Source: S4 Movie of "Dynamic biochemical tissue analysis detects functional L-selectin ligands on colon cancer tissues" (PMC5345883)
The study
The authors use dynamic biochemical tissue analysis, in which microspheres coated with the adhesion protein L-selectin are perfused across tissue sections in a parallel plate flow chamber, to test for L-selectin ligands that work under shear flow on human colon tissues.

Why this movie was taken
It is a specificity test. Before perfusion the sections were treated with sialidase (from V. cholera, 30 min at 37 °C), an enzyme that cleaves sialic acids, which decorate certain L-selectin ligands. Three panels show 5 µm sections of fixed, paraffin-embedded human colon cancer: (A) signet ring cell carcinoma, (B) mucinous adenocarcinoma, (C) papillary adenocarcinoma. The tissue is not living; only the microspheres, 10 µm in diameter, are expected to move. Greyscale transmitted light (the paper mentions phase contrast), 5x objective, no fluorescent marker. The printed clock runs 00:00 to 00:05, probably min:s, over 51 frames (about 0.1 s apart if so). No scale bar; wall shear stress and flow direction are not stated for this movie.

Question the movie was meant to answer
How do L-selectin microspheres behave as they pass over sialidase-treated sections of each tumour type?

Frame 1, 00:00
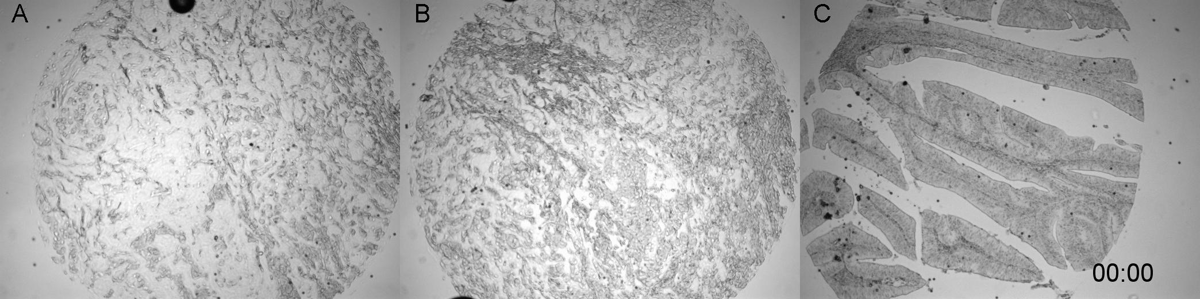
L-selectin is the leukocyte adhesion protein that catches flowing cells on a vessel wall. In other systems its lectin domain forms brief, calcium-dependent bonds with sialylated, fucosylated and often sulfated glycans, and quick bond turnover under shear lets a cell roll. Here, 10 µm microspheres stand in for the leukocyte and fixed tumour sections for the wall, so adhesion depends on the glycans left in the tissue. Sialidase should have stripped accessible sialic acids: if the ligands need them, beads should pass at fluid speed, whereas slow rolling or arrest would point to resistant or sialic acid-independent ligands, or to nonspecific sticking.

The three tumours present different surfaces. The signet ring carcinoma is loose and discohesive, the mucinous tumour has strands and cell islands around pale spaces that were probably mucin pools, and the papillary tumour forms compact fronds separated by open clefts.

Beads are already in the chamber, seen most clearly as round dark dots over the papillary fronds and also over bare glass beyond the tissue edge. Their presence over tissue therefore does not show binding. One frame cannot separate bound from passing beads, and in the two textured tumours small beads are hard to tell from tissue; displacement over the next frames must decide.

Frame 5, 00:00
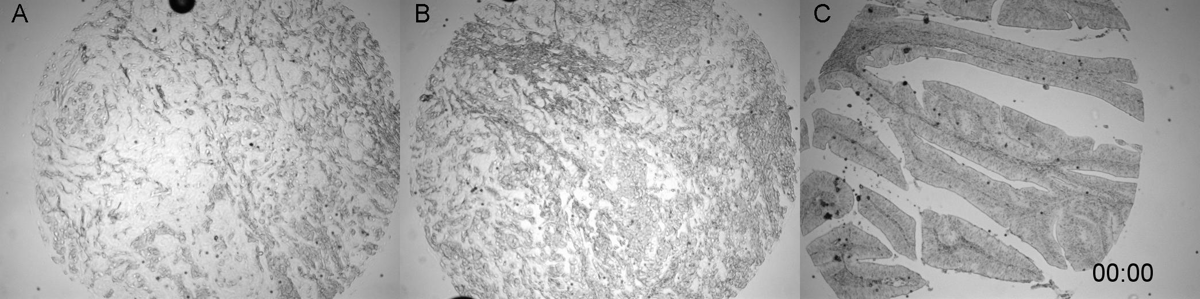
The L-selectin beads travel over the sialidase-treated mucinous tumour without being captured, as expected if their glycan ligands lack accessible sialic acid. Every bead that can be followed moves in the same direction with nearly equal steps, about three bead diameters per frame for the slower ones and two to four times that for others. None pauses or slows as it crosses strands or pale spaces. The range of speeds probably reflects bead height, since fluid in a parallel plate chamber moves faster away from the wall, and a pair of joined beads turns as it travels, as local shear would make it do. Very brief bonds cannot be excluded without the wall shear stress.

A pair and two single bead-like bodies stay fixed in the mucinous tumour, as do dark spots on the papillary fronds; these may be stuck beads, pigment or debris. Beads also change position beside the signet ring and papillary tissue, but their individual paths are harder to follow.

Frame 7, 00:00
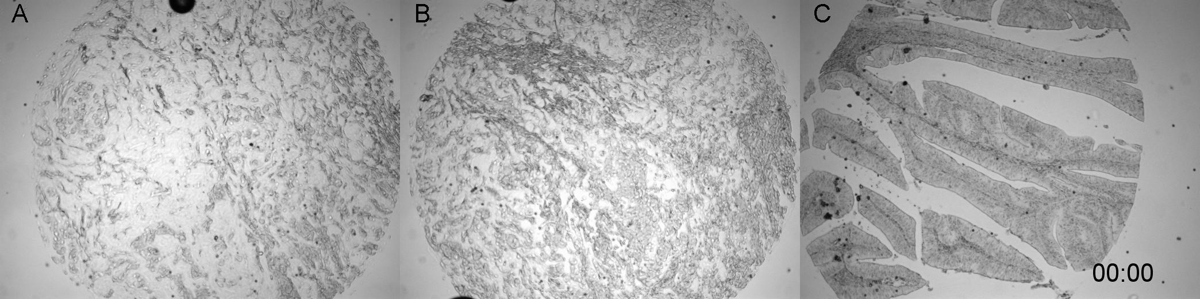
The L-selectin beads keep passing over the sialidase-treated mucinous tumour at their own steady speeds, with no sign of capture. Six single beads followed across both intervals each take almost the same step twice, about three diameters, and the turning pair keeps pace with them. Others cover roughly ten diameters per step, probably because they ride higher in the flow. Selectin rolling in other systems is typically jerky, because bonds form and break at random, so this regularity favours fluid transport, though two steps cannot exclude brief tethers.

The papillary tumour adds an internal reference. Beads in a cleft and beyond the tissue edge, where no tumour ligands should be exposed, advance by matching steps, and at least one over a frond appears to do the same, so the frond is not visibly braking it.

The signet ring tumour behaves alike: its slower beads move about two to four diameters per step inside the tissue, and almost all repeat their step. The fixed bodies noted earlier have not moved; none was seen to arrive.

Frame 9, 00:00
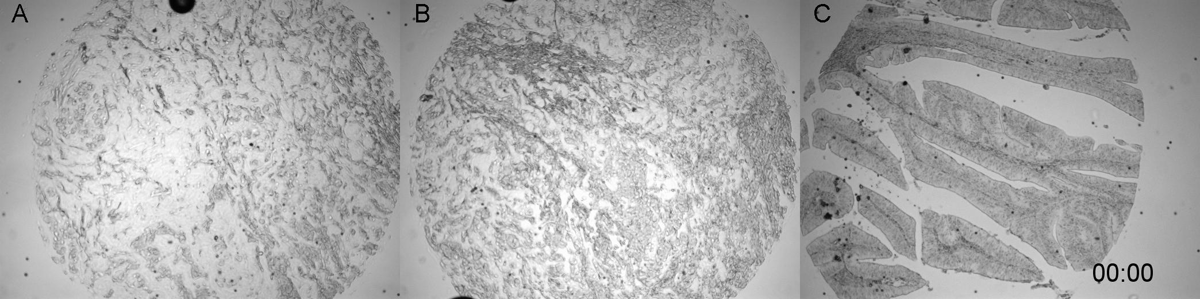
The L-selectin beads still move over the sialidase-treated mucinous tumour at fluid-like speeds and are not captured. Near-wall beads advance about three diameters per step, others about six or twelve, and most repeat their own step almost exactly. One very fast bead passes close to a fixed body without losing speed. Lasting bonds would have produced pauses, so few working ligands probably remain. The slowest bead shortens its second step by about half a diameter as it nears another fixed body. That could be drag near the wall, contact with the body or a brief bond; the bead does not stop.

The signet ring carcinoma offers a margin test: a bead at the tissue edge moves onto bare glass in two equal steps of about three diameters, showing no visible restraint. Inside this tumour another bead jumps from about 2.7 to 3.6 diameters as it passes a dark strand, without pausing first. It was probably lifted into faster flow by uneven tissue, though release from a weak bond would look similar. The fixed bodies in the mucinous tumour stay put, and none is seen to form from a passing bead.

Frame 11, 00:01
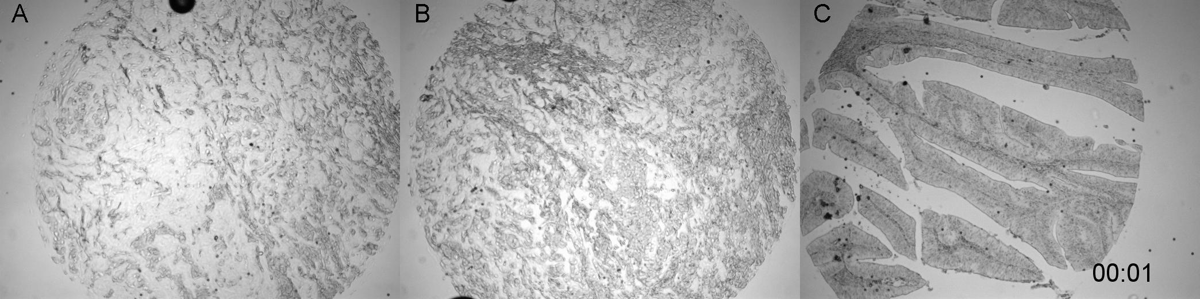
An L-selectin bead in the mucinous tumour is braked as it skirts a fixed body, the first clear slowing seen after sialidase, yet it is not held. It had been taking 2.2 to 2.8 diameters per step; now it shifts sideways around the body and takes about 1.3, then 1.7. Slowing at the point of contact, with a detour, suggests a physical obstacle, though a brief bond to the body cannot be excluded.

Over the papillary tumour no bead is captured. Three beads pass from bare glass across the cut edge onto or over the fronds, each at about eleven or twelve diameters per step before and after, and a joined pair crosses a frond at the same pace; these probably ride too high to test the surface. Two slower beads over fronds are more informative, repeating steps of about two and two and a half diameters. Their steadiness fits free movement close to the wall, but smooth rolling on residual or sialic acid-independent ligands cannot be excluded from so few steps. The dark clusters on the fronds stay fixed, and none of the followed beads joins them.

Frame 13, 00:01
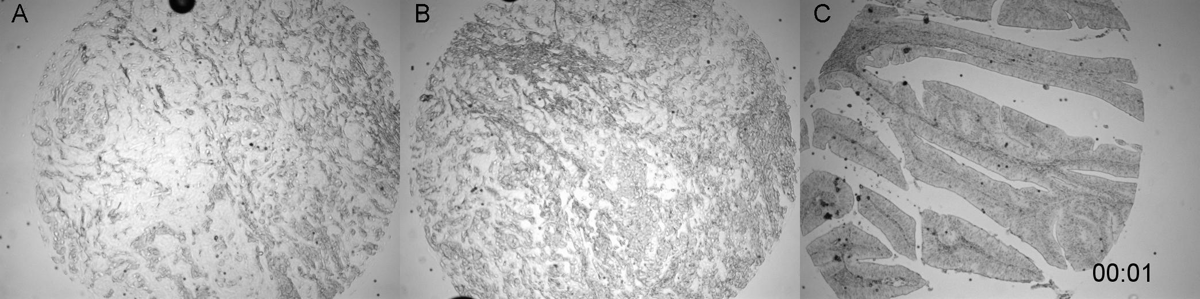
The L-selectin beads still stream over the papillary fronds without arresting, but they separate into fast and slow travellers. Seven single beads over tissue or crossing a frond edge move about ten to thirteen diameters per step. One passes straight over a fixed dark body, and another catches up with a slow bead, as expected of freely carried beads at different heights.

Three slow beads test the surface better. Two over fronds advance a little over two diameters per step at nearly constant pace. The third does change: it had crossed the frond at about 2.1, and on reaching the tip of a narrow cleft drops to about 1.4 for both steps. The slowing coincides with the edge of the tissue, so a step in surface height or local shelter is likely, but brief bonds there remain possible.

Slow travel does not require tissue. A bead on bare glass upstream of the signet ring tumour moves at only about 1.6 diameters per step, roughly 160 µm/s if steps last 0.1 s. Near-wall drag alone therefore reaches such speeds. In the mucinous tumour the bead braked at a fixed body has moved on at about 2.5, then 3.1 diameters.

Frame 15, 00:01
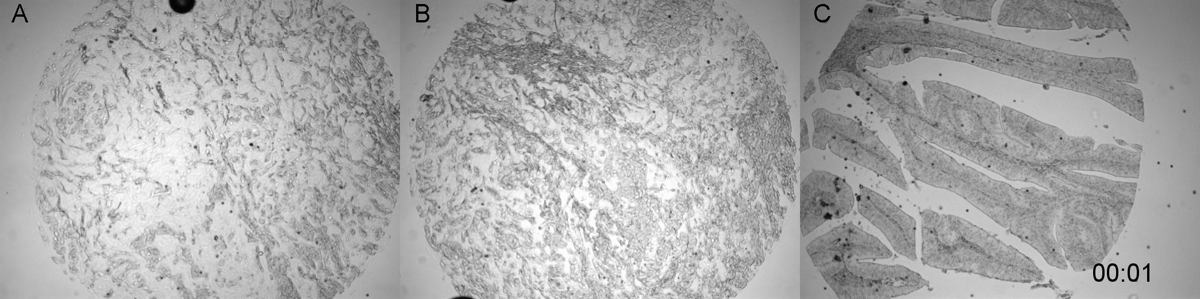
The L-selectin beads again slide past the sialidase-treated mucinous tumour without capture. Two single beads over its strands repeat a step of about three diameters almost exactly, near 300 µm/s if steps last 0.1 s, so near-wall fluid transport is the simple reading. The bead braked earlier by a fixed body also runs at about three, slightly faster than before it met the body, as if the encounter had lifted it into quicker flow. A joined pair goes about ten diameters, then slightly further, reorienting as it travels. Two coated surfaces give it twice the chance to bind, yet it does not slow, though it probably rides too high to test the tissue well.

The fixed pair and its single neighbours have not moved or gained a bead; another fixed body beside a pale space makes three singles rather than the two counted before, and none was seen to land.

In the papillary tumour, the bead slowed at the cleft tip recovers to about 1.9 diameters per step. Another slows from about 2.3 to 1.8 as it comes off a frond onto cleft glass, the opposite of release from a sticky surface; it has probably stepped down into slower flow beside the glass.

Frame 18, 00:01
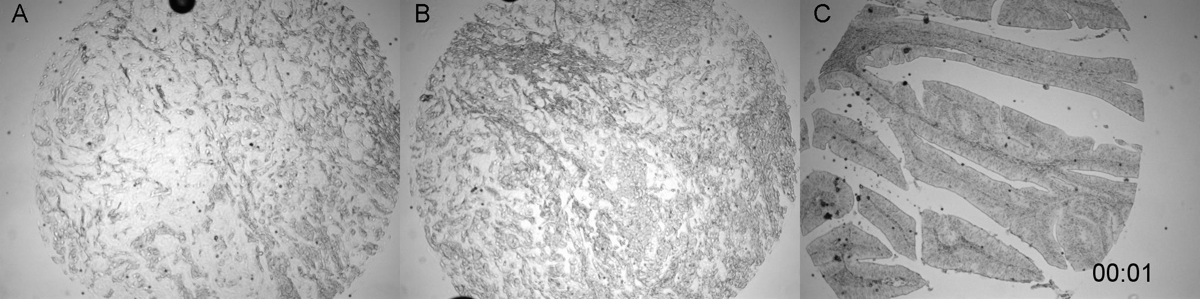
The L-selectin beads leave the mucinous tumour without speeding up, which is better evidence that the sialidase-treated tissue was not holding them. One slow bead advances just under three diameters per step over tumour strands and keeps essentially that pace as it crosses the cut margin onto glass. If weak bonds had been braking it, losing contact with tumour glycans should have let it accelerate. A neighbour over the strands repeats steps of about three diameters, and a bead already on glass takes about two and a half, so slow motion does not need tissue and near-wall drag is its likelier cause.

In the papillary tumour, the bead that slowed on coming off a frond crosses a small fixed speck in the cleft and jumps from about 1.9 to 3.2 diameters per step. It was probably lifted over the speck into faster flow. The joined pair leaves the mucinous tissue at eleven to twelve, probably higher in the stream.

The fixed pair and the three single bodies hold still and gain no beads. A few dark bodies in the signet ring tumour are also stationary, but their identity is unclear; beads passing over its interior keep their pace.

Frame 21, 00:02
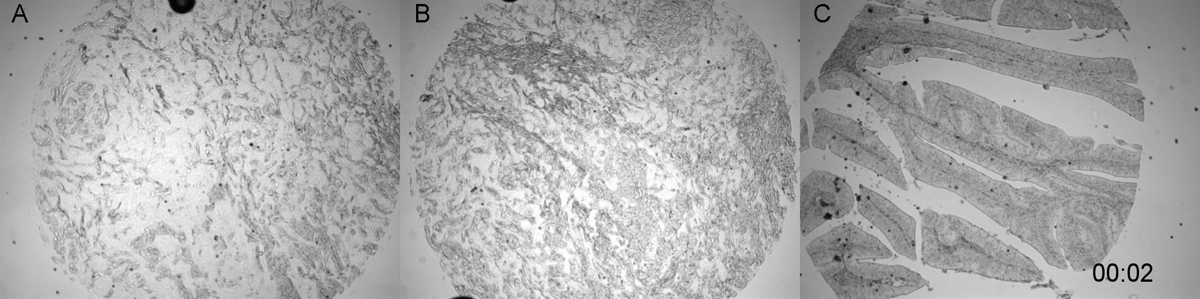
An L-selectin bead nearly stops on the papillary tumour, the strongest slowing so far after sialidase, but it is released within about two steps. It had crossed a frond at nearly three diameters per step and the narrow cleft beyond. On reaching a small fixed body at the lip of the next frond it moves only 0.4 diameter, then 1.3, then about 2. The pause sits exactly on that body, so collision is the simplest cause; a bond lasting about a tenth of a second would look much the same.

Other beads are not slowed by the fronds. One passes over a frond, the open cleft and the neighbouring frond at about five and a half diameters at every step, and another holds about five over a frond. Faster beads and a joined clump also keep their pace, though they probably ride high.

The signet ring tumour shows what a tissue edge does by itself. A bead drifting over bare glass at about 1.9 diameters per step jumps to 3.4 as it meets the cut margin. Ligands there should slow it, not speed it, so the section probably lifts the bead into faster flow. The fixed bodies gain no beads.

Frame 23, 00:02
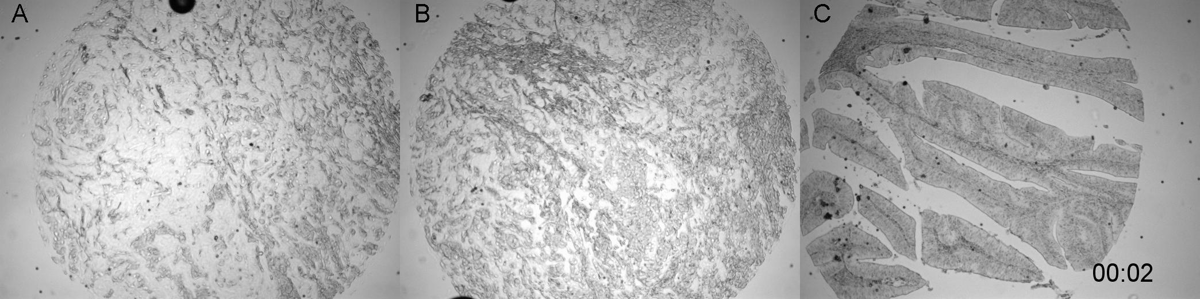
The sialidase-treated signet ring carcinoma again speeds an L-selectin bead up at its upstream margin instead of catching it. The bead moves about 1.6 diameters per step over bare glass, then 2.9 as it meets the cut edge. A rise onto a section several micrometres thick, into faster flow, explains this; adhesion would have done the reverse.

Inside the tumour the discohesive cells and stroma do not capture beads either. One crosses from the edge of a cell cluster into a pale, loose area with two nearly equal steps of about six diameters, another crosses strands at about seven, and slower beads repeat two and a half to three. Few exposed glycans here are likely to form lasting bonds. A dark pair and a nearby single body stay fixed without gaining beads; they could be stuck beads, pigment or debris.

The papillary tumour shows the same rule in the other direction. A slow bead leaving a frond for the cleft drops from about 2.3 diameters per step to about 1.5, then stays near 1.7 over the glass. Loss of contact with a holding surface should have sped it up, so height above the wall is the likelier control.

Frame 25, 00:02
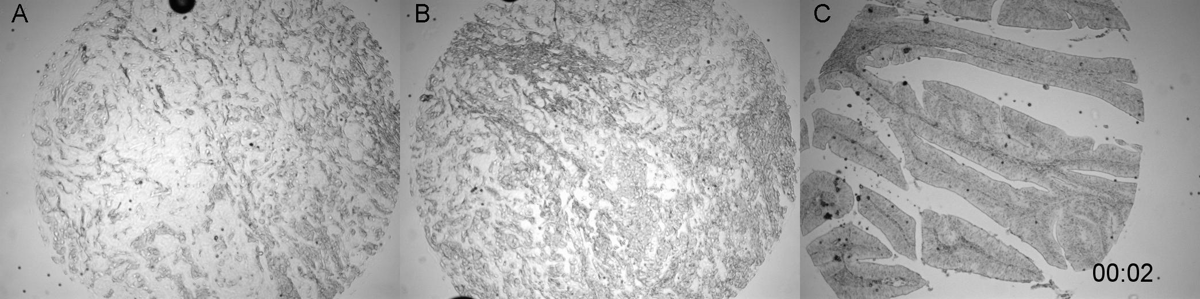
The sialidase-treated signet ring carcinoma meets more slow beads and again fails to capture the L-selectin coating. Two separate beads drift side by side through a pale, loose area at about three diameters per step, and another crosses stromal strands at about three and a half. All nearly repeat their steps without pausing. Beads at the lower margin and already on glass move at a similar three to four diameters, so the interior adds no obvious drag; few working ligands are probably exposed. At 0.1 s per step this is roughly 300 to 350 µm/s, more like near-wall flow than typical selectin rolling, though very brief bonds remain possible.

A compact, elongated body, possibly two joined beads, takes about seven diameters per step over the strands. A faint bead passes over the round cell cluster at about fifteen, probably too high to probe its glycans. The fixed pair here gains no bead.

In the papillary tumour, a slow bead moving from cleft glass onto a frond takes one shorter step, about 1.7 instead of 2.1 diameters, at the edge. Contact with the raised edge or a brief bond could both cause this; the bead does not stop.

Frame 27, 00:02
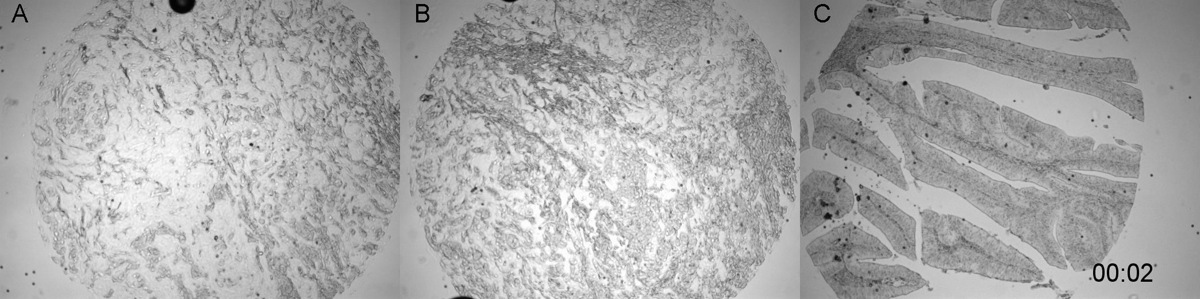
The sialidase-treated signet ring carcinoma releases L-selectin beads onto glass without any jump in speed, so its downstream margin shows no sign of grip. A slow bead near the top of the tumour advances about three and a half diameters over the tissue, then the same distance across the cut edge. Weak bonds to tumour glycans should have held it back until it left, so near-wall drag explains its pace better. A faster bead crosses the same margin farther down at about eleven diameters per step on both sides, probably too high to probe the surface. Inside the tumour, two slow beads repeat steps of just under or about three diameters through the loose stroma, and another repeats six.

The mucinous tumour gives a less tidy case. A slow bead that had crossed much of the section at 2 to 2.8 diameters per step jumps to about 3.4 among the strands, with no pause beforehand. Uneven tissue probably lifted it, but escape from smooth, weak rolling cannot be ruled out from its track.

A faint speck stays fixed on bare glass beyond the tissue, a reminder that immobility alone does not demonstrate ligand binding.

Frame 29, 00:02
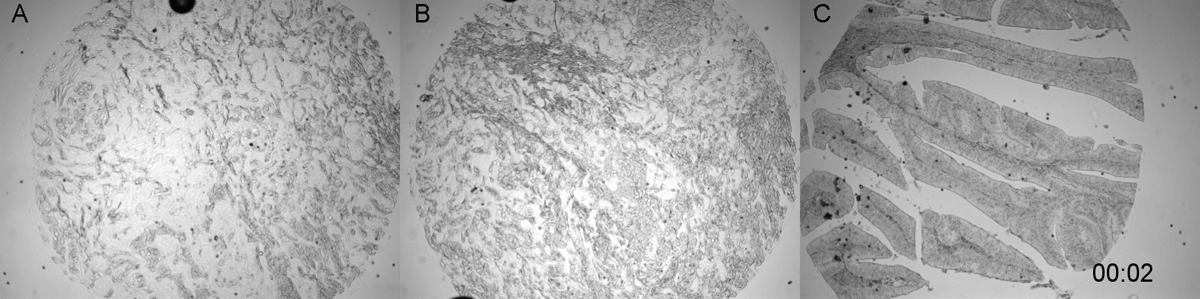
The L-selectin beads now give the papillary tumour its own slow-bead control on bare glass upstream, before they reach the tissue. One advances about 2.4 diameters per step and another about 3.2, each almost identically twice. This overlaps the two to two and a half diameters of slow beads over fronds. With still slower beads on glass beside the signet ring tumour, at 1.6 to 1.9, near-wall drag can explain most of the slowness over fronds without tumour ligands. It does not by itself explain the sudden dips at tissue edges and fixed bodies, where obstacles or brief bonds must act.

A bead crossing from glass over a frond into a narrow cleft holds about seven and a half diameters, while another over a frond holds about four and a half. Beads at eleven to thirteen overtake without interruption, probably higher in the stream. No followed bead is captured, consistent with few working ligands after sialidase, though without an untreated section this movie alone cannot credit the enzyme.

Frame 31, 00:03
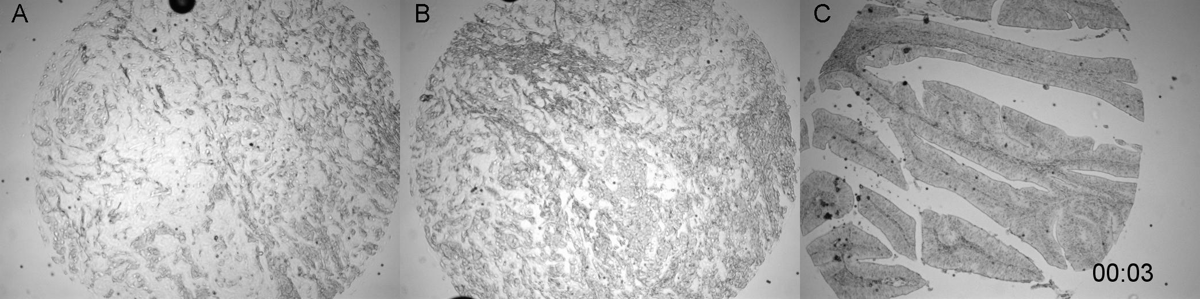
The papillary tumour gives mixed answers at its edges, and neither bead tested there is captured. One L-selectin bead had crossed a frond at about two diameters per step and now takes about 2.5 and 2.4 as it leaves the frond margin for the open cleft. That modest gain is what release from weak bonds would give, but other beads slowed on leaving a frond, so local flow over the edge and cleft could equally explain it.

A second bead comes out of the cleft tip onto the edge of the round frond and slows sharply, from about 2.1 diameters per step to 1.3 and then 1.0. At 0.1 s per step this is near 100 µm/s, slower than beads seen on bare glass. It does not stop. The bead is probably pressing against the raised edge of the section, though short-lived bonds to residual ligands there remain possible.

Another bead crosses a frond toward a narrow cleft at nearly five diameters in both steps. The frond clusters stay fixed and gain no followed bead. Other fixed bodies sit in the open clefts, where nonspecific sticking or debris is more likely than ligand binding.

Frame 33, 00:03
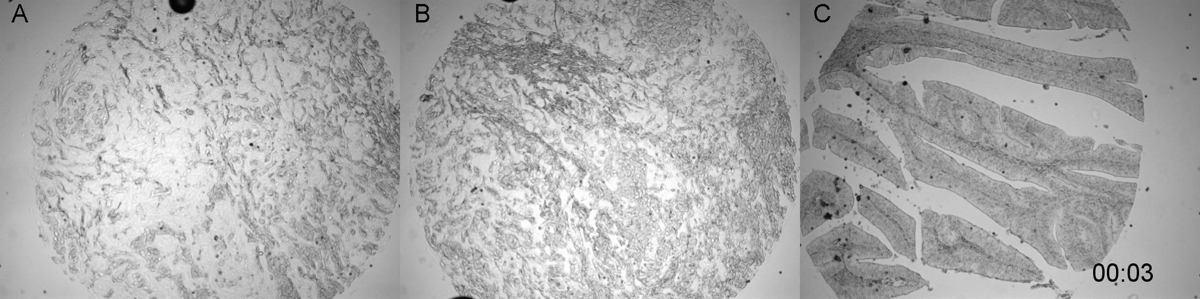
The L-selectin bead that had been braked at the edge of the round papillary frond leaps ahead at about 3.6 diameters in both steps, after only one in its last step. It now moves faster than before it met the edge, as expected if it climbed the step and rides higher in the flow. Escape from a bond alone would only restore its earlier pace near the wall.

Elsewhere on the fronds beads keep several constant speeds. One moving about five and a half diameters per step overtakes another moving just over two; both share the tissue surface below, and neither changes pace. Lower down, a bead leaves a narrow cleft and moves onto the round frond at about 1.7 diameters in each step. It has not yet slowed on the tissue, but at 0.1 s per step this is near 170 µm/s, so smooth rolling remains possible. Another crosses from a frond tip over a cleft to that frond's margin at nearly four diameters, also without change.

A blurred, ring-like pair enters over the mucinous tumour at about twelve diameters per step. It is probably two joined beads above the focal plane, and its speed supports the height explanation. Fixed clusters gain no followed bead.

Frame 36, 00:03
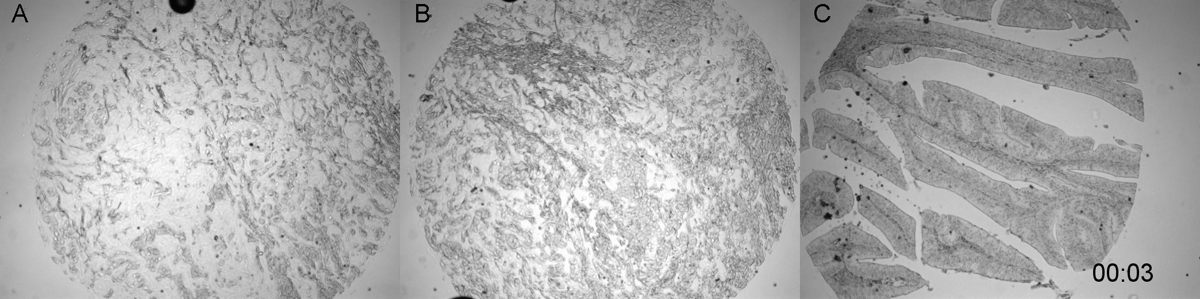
An L-selectin bead slows on the round papillary frond as it runs up against a cluster of fixed dark bodies, but even there it is not captured. Its steps shorten from about 1.6 to 1.1 diameters, and it bends around one body of the cluster. The place and the detour point to an obstacle; brief bonds to the bodies or the tissue cannot be separated from it.

The signet ring margin again lifts a bead. Over bare glass it moves 1.8 diameters per step, then 3.2 and 3.4 as it passes onto the tissue, so the section speeds it up. Deeper in the same tumour another bead takes one short step, about 2.4 diameters, then 3.2 and 4.0.

At the upstream margin of the mucinous tumour, faster beads cross without change. Two travel one behind the other at about four diameters per step, the leader over dense tissue while the follower is still approaching across glass, and their steps match to within measuring error. Farther inside, a bead repeats about five and a half diameters three times, over strands and into a pale area. The fixed bodies gain no bead. Few working ligands probably remain, although very brief bonds could escape this sampling.

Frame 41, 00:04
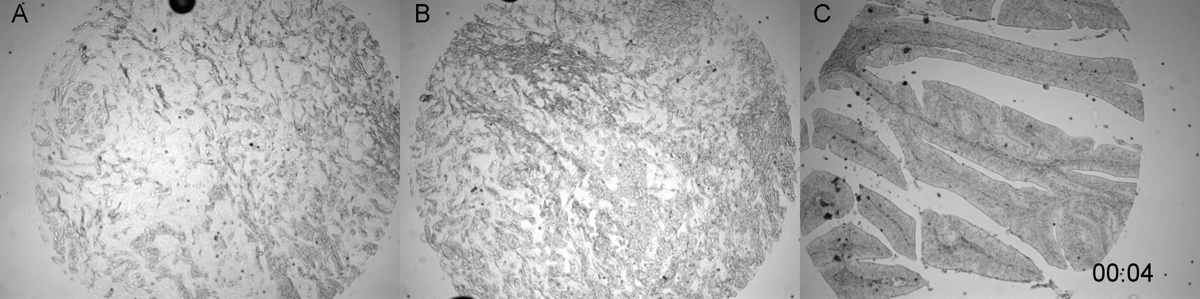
The sialidase-treated mucinous tumour fails to interrupt a long slow-bead journey. One near-wall L-selectin bead moves from looser tissue along a dense strand for five consecutive steps of about three diameters each, varying by less than half a diameter. It has crossed most of the section at that pace, so bonds strong enough to give a visibly short step must be rare along its path. A second bead repeats about five and a half diameters as it comes from looser tissue onto the same strand, and a third, at about seven, runs close to a fixed body without slowing. Height in the flow explains these differences better than ligand binding.

The papillary bead held up at the fixed cluster leaves it at about 2.7 diameters per step after 1.1, faster than before it arrived, as if it had ridden over the obstacle. Upstream of that tumour, a bead on bare glass repeats only about 1.4 diameters per step, near 140 µm/s at 0.1 s per step. Free near-wall travel can therefore be as slow as most of the slow motion seen over fronds.

The fixed pair and neighbouring single bodies gain no bead, though bonds much shorter than one step would remain hidden.

